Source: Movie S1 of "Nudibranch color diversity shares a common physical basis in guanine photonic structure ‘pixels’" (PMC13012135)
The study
The authors compare dorid and aeolid nudibranchs using light microscopy, reflectance spectra, Raman spectroscopy, electron microscopy and optical simulations, to ask how the colours of their skin are produced.

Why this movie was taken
It is the only movie of the paper and shows the look of one individual of the dorid Chromodoris annae, bought from an aquarium supplier, under a Keyence VHX-7100 digital microscope at 50× magnification. There is no label, stain or genetic marker: the colours are the animal's own, seen under the microscope's lighting. The paper describes this species as having yellow, white, black and blue stripes on the mantle and orange gills and rhinophores. Single panel. Frame interval, real duration and scale bar are not stated. The file has 3169 frames but only about 440 distinct ones, so many repeat. The first and last frames are almost black with a few faint pale spots, and the paper does not say what these are.

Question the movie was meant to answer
What do the differently coloured regions of the animal look like, and does their colour change or stay the same with the direction from which they are seen?

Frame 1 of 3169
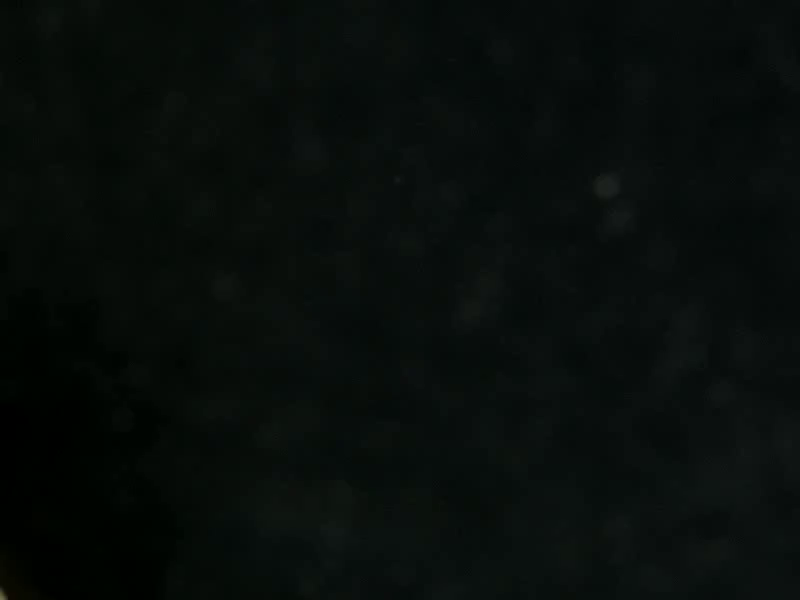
Chromodoris annae is a shell-less sea slug whose soft mantle carries bold stripes of yellow, white, black and blue, with orange on two organs: the paired rhinophores, which smell the water, and the gill tuft around the anus. In related chromodorids, such patterns warn fish of toxins taken from sponge prey. Skin can make colour in two ways. Pigments absorb part of the spectrum and look much the same from any side, whereas tiny reflecting structures send back selected wavelengths by interference. Well-ordered, flat stacks of reflectors change hue with angle, but disordered or variously tilted ones can hold a steady hue, so constancy alone would not prove pigment. Watching the regions as the animal or its viewing angle shifts tests this directly.

At this moment no stripe, rhinophore or gill can be recognised. Only faint pale spots, a darker irregular patch and a sliver of warm colour at one corner emerge from near-darkness. The sliver may be the animal's edge, and the spots could be reflecting grains in skin, or simply particles on the surroundings; the frame cannot decide. The greenish cast appears only after strong brightening, so it says little about true skin colour. No motion or physiological state can be judged yet.

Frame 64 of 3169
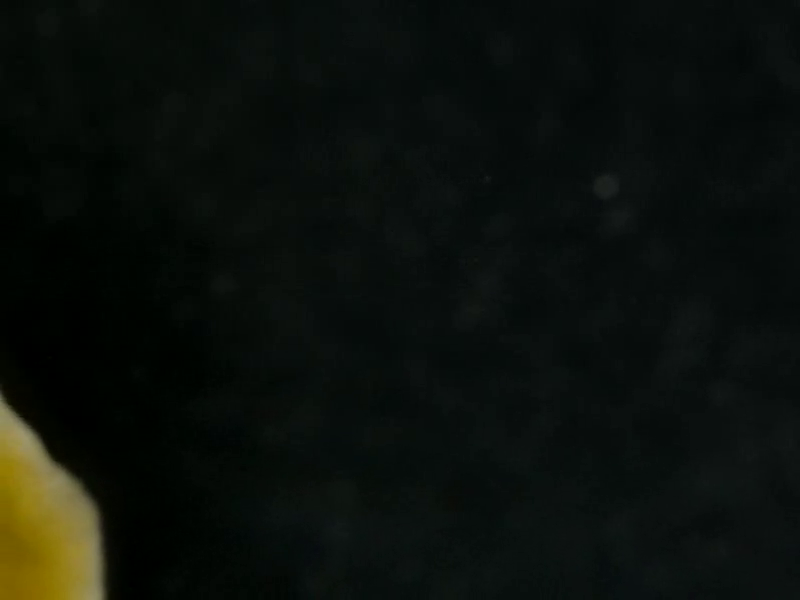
The slug is moving into view under its own power, most likely crawling. Its yellow edge advances fairly steadily while the pale spots around it stay in place, so the microscope stage is not carrying it in. This also settles part of my earlier doubt: the warm sliver was the animal, and the spots belong to the surroundings rather than its skin. The dark patch spreads ahead of the body like a shadow.

Nudibranchs generally glide on a mucus-coated foot driven by cilia and muscle; the foot is hidden here, so that mechanism is inferred. The leading outline becomes more rounded and gently lobed, as expected of the flexible mantle skirt, although which end is arriving is unclear.

The yellow is deeper inward and fades to a paler rim, perhaps because the rim is thinner, holds less colouring material or scatters more light. The yellow persists throughout, but too little turning is visible to test angle dependence.

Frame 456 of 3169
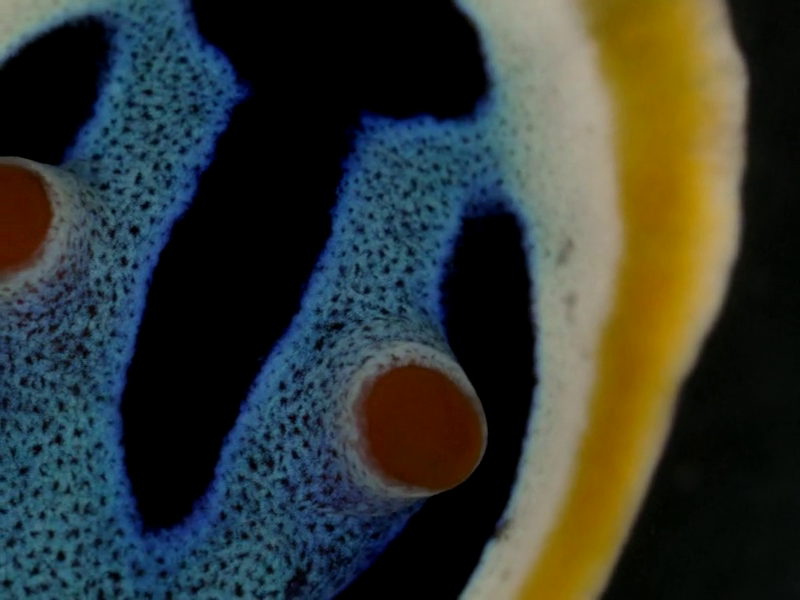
The slug has crawled in head first, turning its head to its left by about 20 degrees as it came: the two orange organs flanking the central black stripe are its rhinophores, each ringed by a pale collar. They look nearly end-on, so their sensory folds cannot be seen. The background spots stay still at first, then shift backward while the head continues to advance past them, so the later displacement combines genuine crawling with a moved view. Most of the left turn comes around the time the first rhinophore enters, and it has nearly ended by now; body-wall muscle or steering by the hidden foot could produce it.

The mantle shows yellow under a pale rim, then white, then blue and black. The blue skin is a mosaic peppered with black flecks, deeper blue beside black stripes and fading to teal-white toward the white band. This suits tiny reflectors over dark, light-absorbing material, with denser or more varied scatterers giving white; the layers themselves are unresolved. Around the rhinophore bases, where skin rises, the flecks crowd and lengthen, and some skin looks greyer or purplish. Elsewhere blue holds as the animal moves, but the skin rotates in its own plane rather than tilting, so angle-independence remains only weakly tested.

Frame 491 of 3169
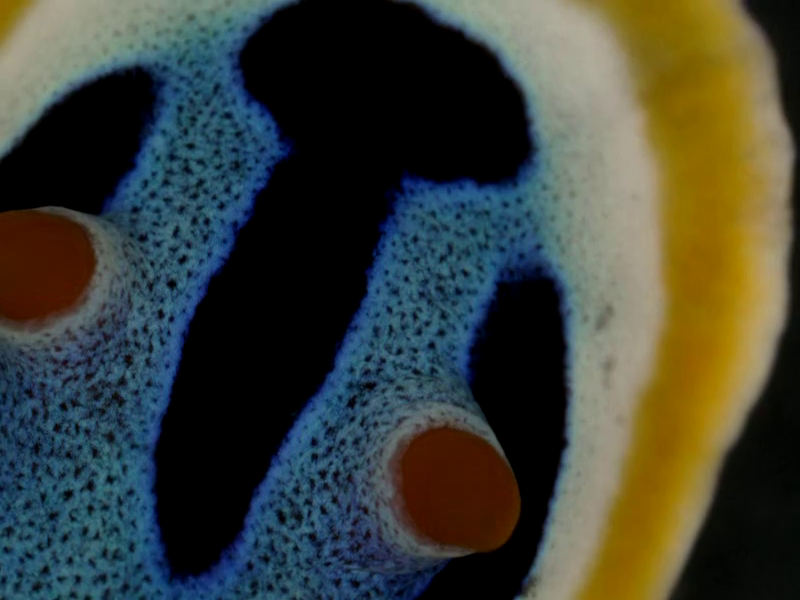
The slug holds its colour pattern while its head is carried backward across the view, showing more of the front mantle. The view has moved: faint spots on the surface beside the mantle edge shift toward the tail by more than the head does. Relative to them the slug is still advancing, forward and somewhat to its right, so crawling continues under an apparent retreat. The front shifts slightly more than the rear of the central black stripe, a small difference of about 2 degrees that could be body flexing, tilt or the start of a turn.

The black flecks keep their arrangement in the blue, and the grey marks in the white band travel with the skin. That fits colouring elements fixed in place, with no sign of the rapid chromatophore expansion seen in squid. The deep-blue borders of the black stripes and the greyer or purplish slopes of the rhinophore bases also travel with the tissue, so local skin structure or slope probably sets these shades rather than position under the lamp. With so little tilt, the steady blue still barely tests angle dependence.

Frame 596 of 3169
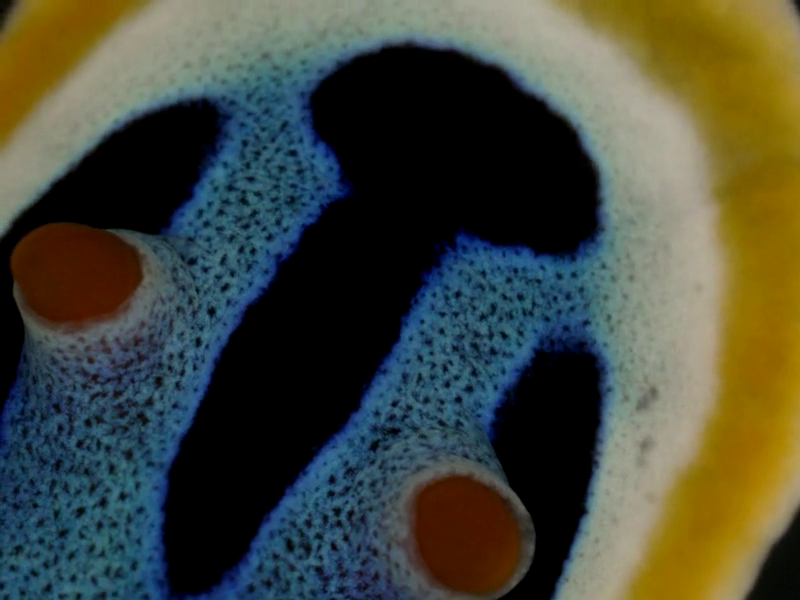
The slug is turning its head to its right, mostly in the second half of the interval. The black stripe swings by roughly 8 degrees, its front sweeping sideways while its rear end barely moves, which supports bending or turning over the plain shift of view that dominated earlier. Body-wall muscle working against internal fluid probably produces the turn; with nothing in the background to refer to, a moved view may still contribute.

The rhinophores change pose too. The right one leaned outward and now points nearer the viewer, exposing its collar on the outer side, while the left shows more of one flank. They may be re-aimed to sample odours, or simply carried by the head.

The orange stays orange in these new poses, and the blue keeps its shade and fleck pattern through the turn. Yet most mantle rotates within its own plane, so its tilt to the viewer hardly changes, and this steadiness cannot separate pigment from disordered reflectors.

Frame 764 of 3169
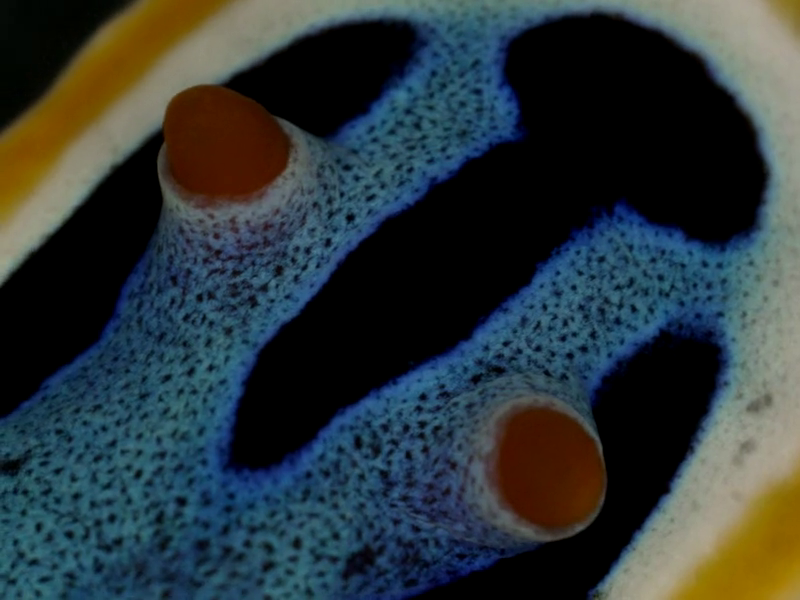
The slug carries on its rightward turn, and more of the body now takes part. The rear half of the central black stripe swings about another 20 degrees while its front swings about 14, whereas earlier mainly the front moved. The trunk is therefore catching up with the head it followed. The stripe roughly keeps its proportions, so the back is not visibly stretching or tipping. Asymmetric body-wall contraction or steering by the foot could produce this, both hidden here, and a shifting view may add some displacement.

The left rhinophore first leans outward, then swings forward by more than the head turns, exposing its tapered side. The right one again overhangs its outer collar. Such partly independent movement suggests their own muscles re-aim them, perhaps while sampling odour.

The left rhinophore stays orange from end-on to oblique, a modest real angle test that fits pigment without proving it. The blue mantle keeps its shade despite its new orientation to the lamp, while purplish tones persist on the rhinophore bases, where sloping skin could reveal some angle dependence or a different local structure.

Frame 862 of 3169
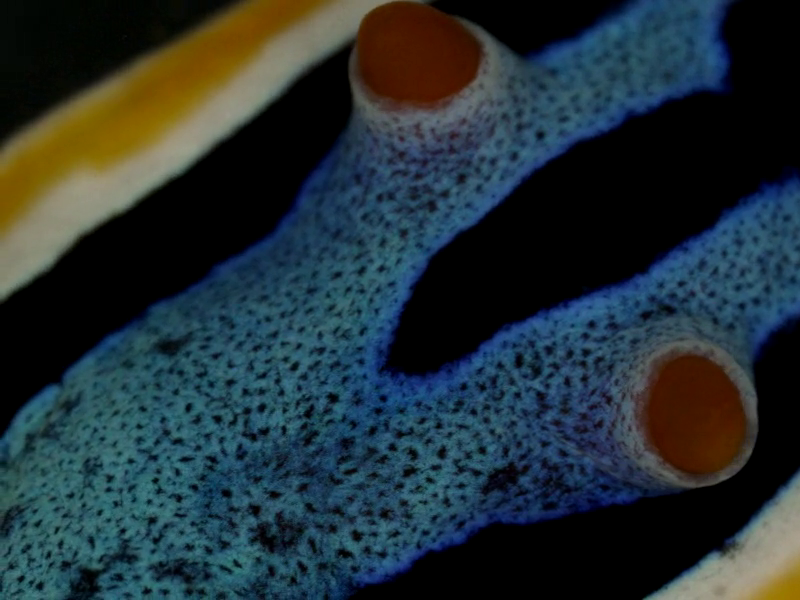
The slug now carries its head out past the front of the view, most likely by crawling, and brings the back behind the rhinophores into sight. The stripe's rear tip advances steadily, roughly along the body axis, while the stripe swings only about another 7 degrees rightward. The turn is therefore easing into forward travel, though a moved view could add to the displacement.

The right rhinophore ends more upright: late in the interval its pale collar becomes visible all round, including the outer side hidden before. Its own muscles probably straightened it, perhaps with slight withdrawal into the sheath, while the left stays oblique. The orange holds through this modest change of angle.

The newly exposed back is broader and more teal, with black flecks merging into irregular blotches. These blotches and the bluer patch on the midline travel with the skin, so hue probably varies with local scatterers and dark backing. The purplish inner slope of the right rhinophore base also persists, favouring local structure over a simple viewing effect, but the tilt is too small to decide.

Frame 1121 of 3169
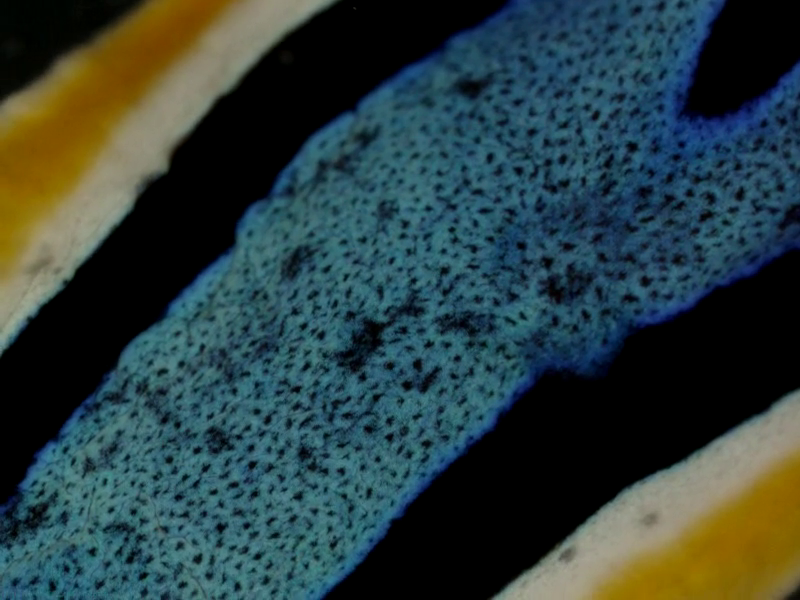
The slug keeps moving forward under its own power and its turn has essentially stopped: the rhinophores leave the view and more of the back follows, while the stripe's rear tip and the blotches behind it keep nearly the same spacing and orientation. Faint spots on the surface beside the left mantle edge confirm crawling, because they stay almost still at first and later drift slightly backward while the skin advances. Measured against them, the path goes from mostly sideways, toward the animal's right, to closer to the trunk's axis, as if the trunk were following the head. The sharper bend at the end of the interval is the view moving. The hidden foot is the likely drive.

The back is a broad teal field, bluer on the midline and deep blue along much of its black borders. At a lobe on the animal's right, blue instead fades raggedly into black, and thin bluish fringes appear where white meets black. Both suggest that thinning scatterers over dark material look bluer, although optical fringing could add to the white edge.

Blotches and hues travel with the skin, supporting fixed local structure. Because the back mostly translates without tilting, its steady teal adds little about angle dependence.

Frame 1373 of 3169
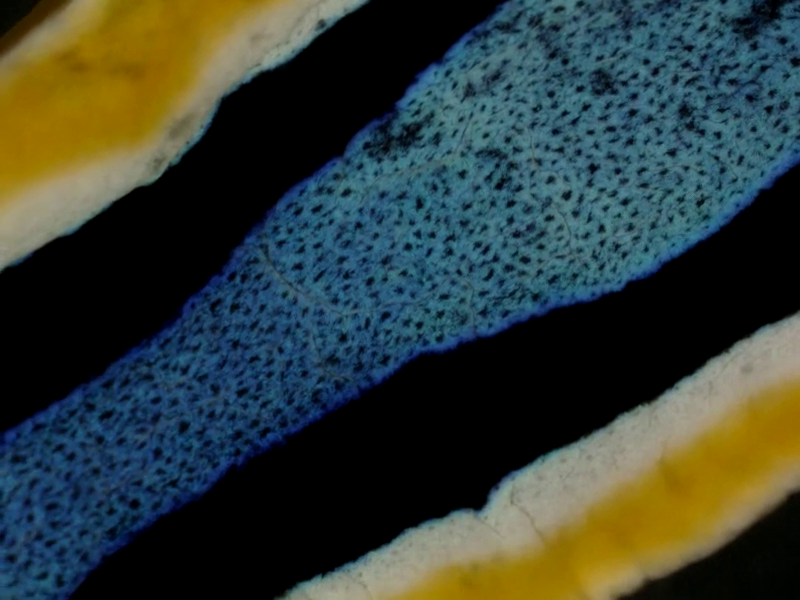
The slug carries on crawling forward past the view, and its rightward turn, which had essentially stopped, resumes gently: the back rotates by about 8 degrees, mostly late in the interval, with almost unchanged spacing between its black blotches. The trunk is therefore swinging without obvious lengthwise stretch there, probably following the head's curve. A faint particle that does not travel with the skin shifts only about a fifth as far as the back in the first part of the interval, so most of this displacement is the animal's own. On the right flank, inside the bend, a notch and fine creases in the white and yellow bands come into view. Compression by the turn could fold the skin there, but they may predate it.

Farther back, the broad teal field narrows into a deeper blue waist. The teal-to-blue transition travels with the blotches and fine pale lines, so it belongs to that skin rather than to the lighting. Thinner or differently sized scatterers over dark material could explain the shift, as could denser dark flecks. The skin mostly turns in its own plane, so angle dependence remains poorly tested.

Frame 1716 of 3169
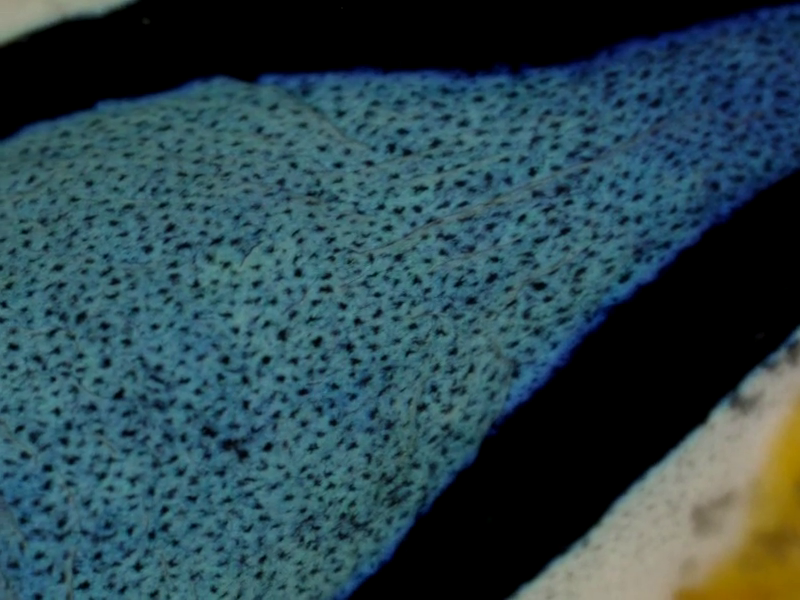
The slug keeps crawling forward and makes a sustained rightward turn of about 20 degrees, so its deep-blue waist crosses nearly the whole view and a broader teal back follows. Where faint surface spots can be seen beside the right flank, they move only about a fifth to a quarter as far as the skin, so most of the travel is the animal's own. The waist stays bluer than the teal on either side throughout, strengthening the case that local skin structure sets this contrast rather than position under the lamp. The hind teal skin arrives blurred and then sharpens, which may mean it lies at a different height from the waist, or that focus changed. Fine pale lines converge toward the waist, probably shallow creases in flexible skin.

On the right flank the mantle edge is pinched into a deep notch, with creases across the yellow band. This lies inside the rightward bend and fits compression there, although the fold entered the view already formed. The yellow deepens to orange along the crease. Repeated reflection or a longer path through pigment could do this, whereas flat interference layers usually shift toward shorter wavelengths when tilted. Shading may contribute. Grey smudges in the white and yellow bands travel with the skin, perhaps dark material showing through. The blue still lacks a strong tilt test.

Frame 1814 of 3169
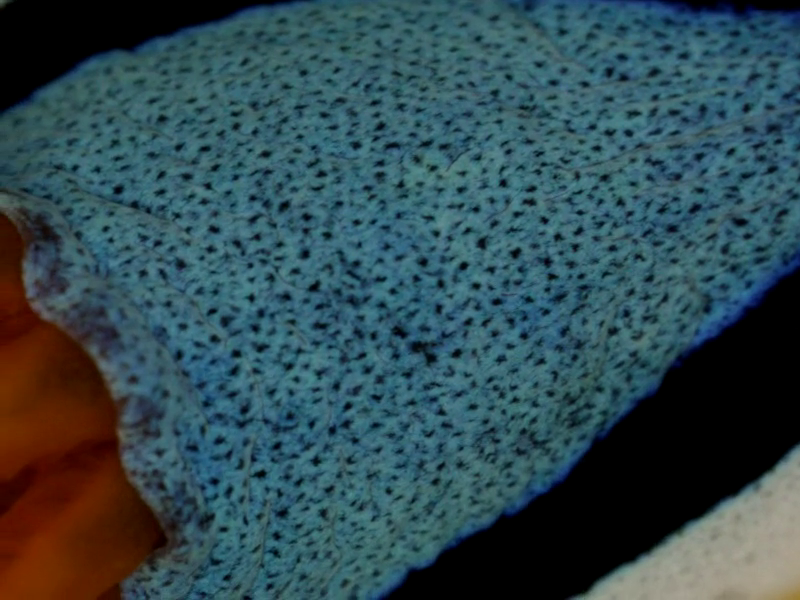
The slug keeps crawling forward and bending gently to its right, bringing its gill region into view. Landmarks on the back advance steadily and rotate together by about 7 degrees with their spacing almost unchanged, so the skin is carried along without obvious stretch, though a moved view could contribute.

The orange tissue is the gill tuft, framed by a scalloped skin rim, probably the edge of the pocket into which dorids can withdraw their gills. The gills are blurred, so they lie at a different height, and their extension cannot be judged. Their orange darkens to red-brown in the recesses, as expected of a pigment with longer light paths or simple shading.

The teal skin becomes grey-blue with purplish patches where it rises into the rim, as around the rhinophores. This recurrence on raised skin could reflect a shorter-wavelength shift with tilt, but thinner scatterers or more dark material around these openings would look similar. The rim keeps these tones as it advances, without enough tilt to separate the explanations.

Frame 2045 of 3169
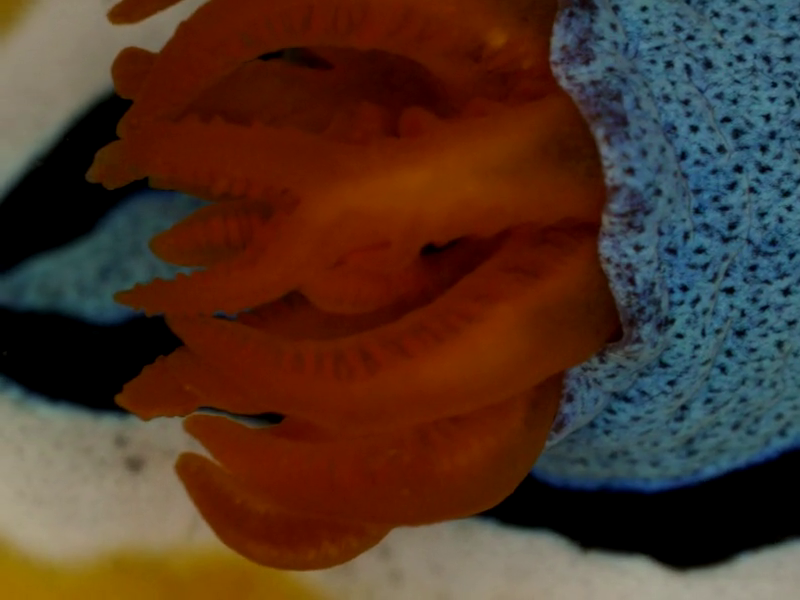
The slug carries on forward with its gills held open. Plume after plume comes into view at a steady pace, trailing back over the hind body; they keep their spacing and show no withdrawal. Their toothed margins and rows of fine ribs fit folded respiratory surfaces, which in dorids enlarge the area for gas exchange. The rim and plumes together swing about 14 degrees, continuing the rightward turn, though a moved view could add to the displacement.

The curved plumes face many directions, yet all are orange to red-brown, without a clear spectral shift along their slopes. That supports pigment, with darker tones where tissue is thicker or shaded.

Skin in front of the rim becomes slightly bluer as it advances, while skin near the black border stays more teal. The change is small, only a few degrees of hue for a patch followed across the view, and the empty surroundings were already bluer on the side toward which the slug travels before it entered. Uneven lighting or camera response therefore explains this shift better than tilted reflectors. Behind the gills, a teal strip resumes between black stripes, so the pattern continues toward the rear.

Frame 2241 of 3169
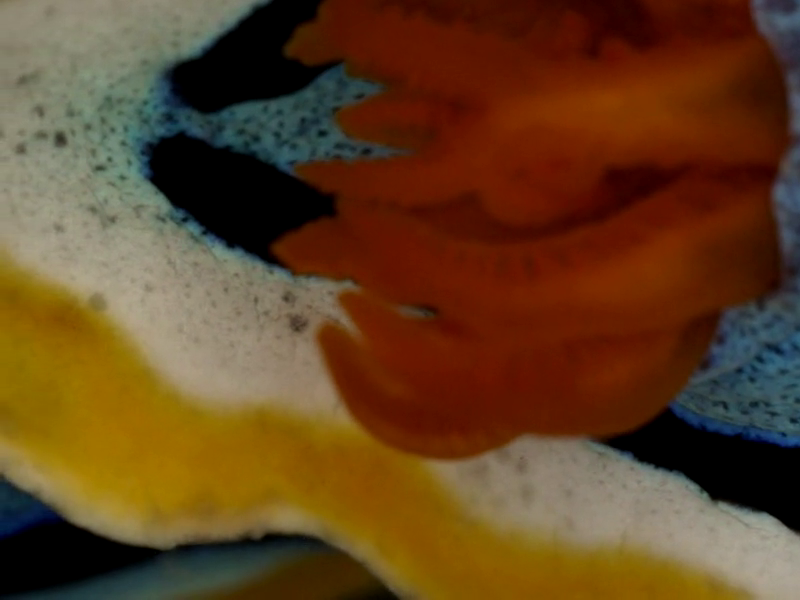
The slug moves forward in two phases, with a near-pause while its gills stay spread, and then a further advance with a sideways drift. The rightward turn continues through the pause at an almost unchanged rate, about 11 degrees in all, so the animal probably kept crawling along its curve while the view moved with it, although no background shows to prove this. The advance reveals the rear mantle, where two black stripes end in rounded tips and the teal strip between them opens into the white band. Beyond the right mantle edge, a blurred body part carrying black, blue-grey and orange bands comes into view, probably the side of the tail or foot, lying lower.

The hind skin sharpens as the gills and their rim blur, so focus has dropped to the mantle. The flecks and ragged stripe edges that emerge were therefore hidden by defocus, not newly formed. Around the stripe tips, deep blue grades through teal to white as flecks thin out. This favours one continuum of scatterers, varying in amount or dark backing, over separate blue and white materials, though layering remains unseen. Gills stay orange, but without enough reorientation for a new angle test.

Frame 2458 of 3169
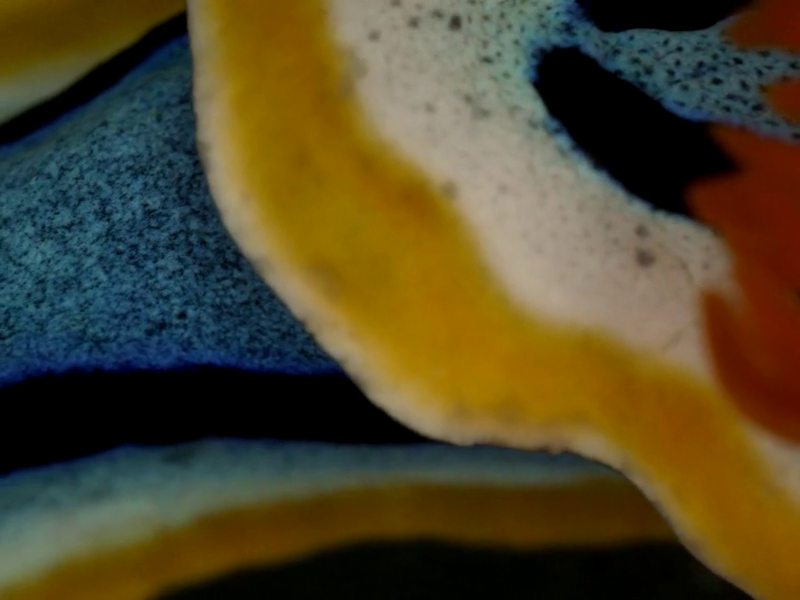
The slug keeps moving forward, carrying its hind mantle edge across the view and exposing the tail behind it. This confirms that the lower banded part is the tail, the back end of the foot. It repeats the mantle's sequence: a blue centre flanked by black, then white and yellow. The mantle landmarks turn about 12 degrees rightward with unchanged spacing, though a moved view may contribute.

The plumes shift forward relative to the mantle, uncovering more of a black stripe. The slug may be lifting or slightly drawing in its gills, but their greater height could produce the same shift by parallax. They remain spread.

Tail blue carries finer, denser flecks than the mantle's teal strip and deepens sharply along the black stripe. This repeated narrow border favours local structure, probably reflectors over dark material, over tilt across the rounded tail. The tail's yellow is browner, perhaps shaded. The mantle colours hold while rotating largely in plane, so angle dependence remains weakly tested.

